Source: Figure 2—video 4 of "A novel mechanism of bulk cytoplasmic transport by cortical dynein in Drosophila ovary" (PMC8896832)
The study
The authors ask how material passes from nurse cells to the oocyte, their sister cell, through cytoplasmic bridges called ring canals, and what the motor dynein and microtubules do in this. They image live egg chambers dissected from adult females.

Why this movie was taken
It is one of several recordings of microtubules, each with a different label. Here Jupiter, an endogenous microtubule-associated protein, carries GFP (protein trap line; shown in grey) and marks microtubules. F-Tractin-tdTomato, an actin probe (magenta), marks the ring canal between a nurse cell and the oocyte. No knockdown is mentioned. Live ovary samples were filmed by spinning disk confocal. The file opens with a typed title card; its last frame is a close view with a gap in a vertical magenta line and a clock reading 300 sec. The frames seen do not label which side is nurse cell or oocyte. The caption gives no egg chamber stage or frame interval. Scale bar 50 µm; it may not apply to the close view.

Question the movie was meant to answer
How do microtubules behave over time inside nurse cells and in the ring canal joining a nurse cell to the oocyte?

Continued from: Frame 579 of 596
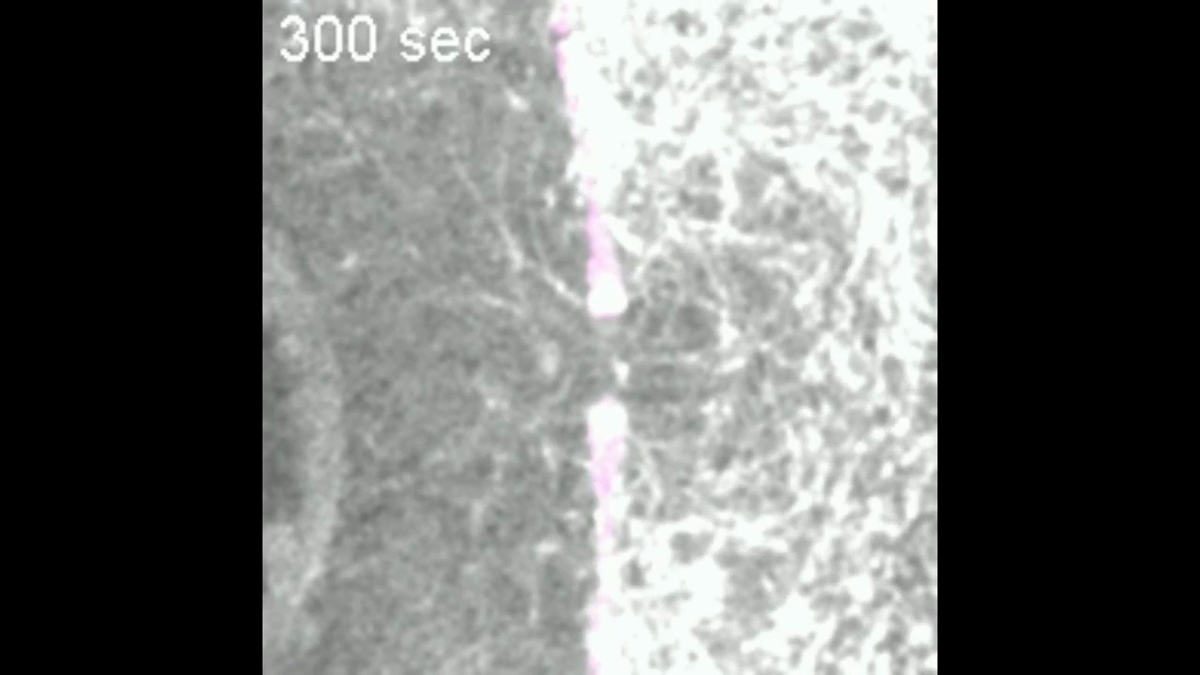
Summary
The central nurse cell supplies the oocyte through an open, actin-rimmed ring canal about 4.5 µm wide, and Jupiter-labelled microtubules and the cytoplasm around them stream through it toward the oocyte. The close view enlarges the same recording as the wide view, and both are replayed, so this is one canal over one five-minute period. Texture in the middle of the canal mouth moves inward at about 120 nm/s in the first 100 sec, 100 in the next and 55 in the last. In the pocket behind the canal it moves at about 65, 90 and 35. The rims do not move, and cytoplasm around the nurse-cell nucleus shows little net motion.

The nurse cell holds a sparse network and the oocyte a much denser one, except in the Jupiter-poor pocket. Bundles arc toward the mouth at 50–100 sec, become sparse near 200 sec and reappear by 250–300 sec. The pocket is smooth about 180–200 sec, is largest until about 250 sec, and is partly crossed by mesh at 300 sec, probably through mixing, although focus also shifts slightly. In other work dynein delivers RNA from nurse cells to the oocyte [PMC10948360]; this movie does not show which force moves the microtubules.

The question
Largely answered. Nurse-cell microtubules are not fixed tracks: near the canal they move, and the net direction is into the oocyte throughout. A strand with a bent front advances about 1.5 µm into the pocket between 90 and 100 sec, and a strand pair shifts along its length between 20 and 30 sec. Dark patches move with the filaments, and a rounded bright body nears the canal at about 90 nm/s, so the movement is shared by the cytoplasm.

No filament's rear end was followed all the way through, so growth or shrinkage may add to what is seen. Jupiter labels whole filaments and cannot separate microtubules that drive the flow from microtubules carried by it. Without a knockdown, dynein's role is untested here.

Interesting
1. Bundles along the canal rim linger for about 100 sec, creeping at most tens of nanometres per second, while mid-canal texture moves at about 100. Wall drag or tethering to the rim could explain it. Moderately sure of the difference. Track inert particles across the canal's width, with and without microtubules.

2. The Jupiter-poor pocket persists behind the canal for most of the recording. It is probably a plume of nurse-cell cytoplasm that displaces the oocyte network before mixing; local microtubule exclusion is an alternative. Moderately sure. Photoconvert a cytoplasmic protein in the nurse cell and see whether it fills the pocket.

3. Polymer density differs sharply across an open canal that is carrying material inward. The oocyte may build or retain microtubules faster than mixing evens them out. The difference is clear, though saturation in the oocyte hides its size; the cause is a guess. Photoconvert tubulin separately in each cell, and track growing ends with EB1.

4. The oocyte nucleus goes from oval to tapered between 0 and 300 sec (frames 133 and 295). Surrounding microtubules or flow may deform it, but a shifted section could look the same. Low confidence. Image its full volume over time with a nuclear-envelope marker, with and without acute microtubule depolymerisation.

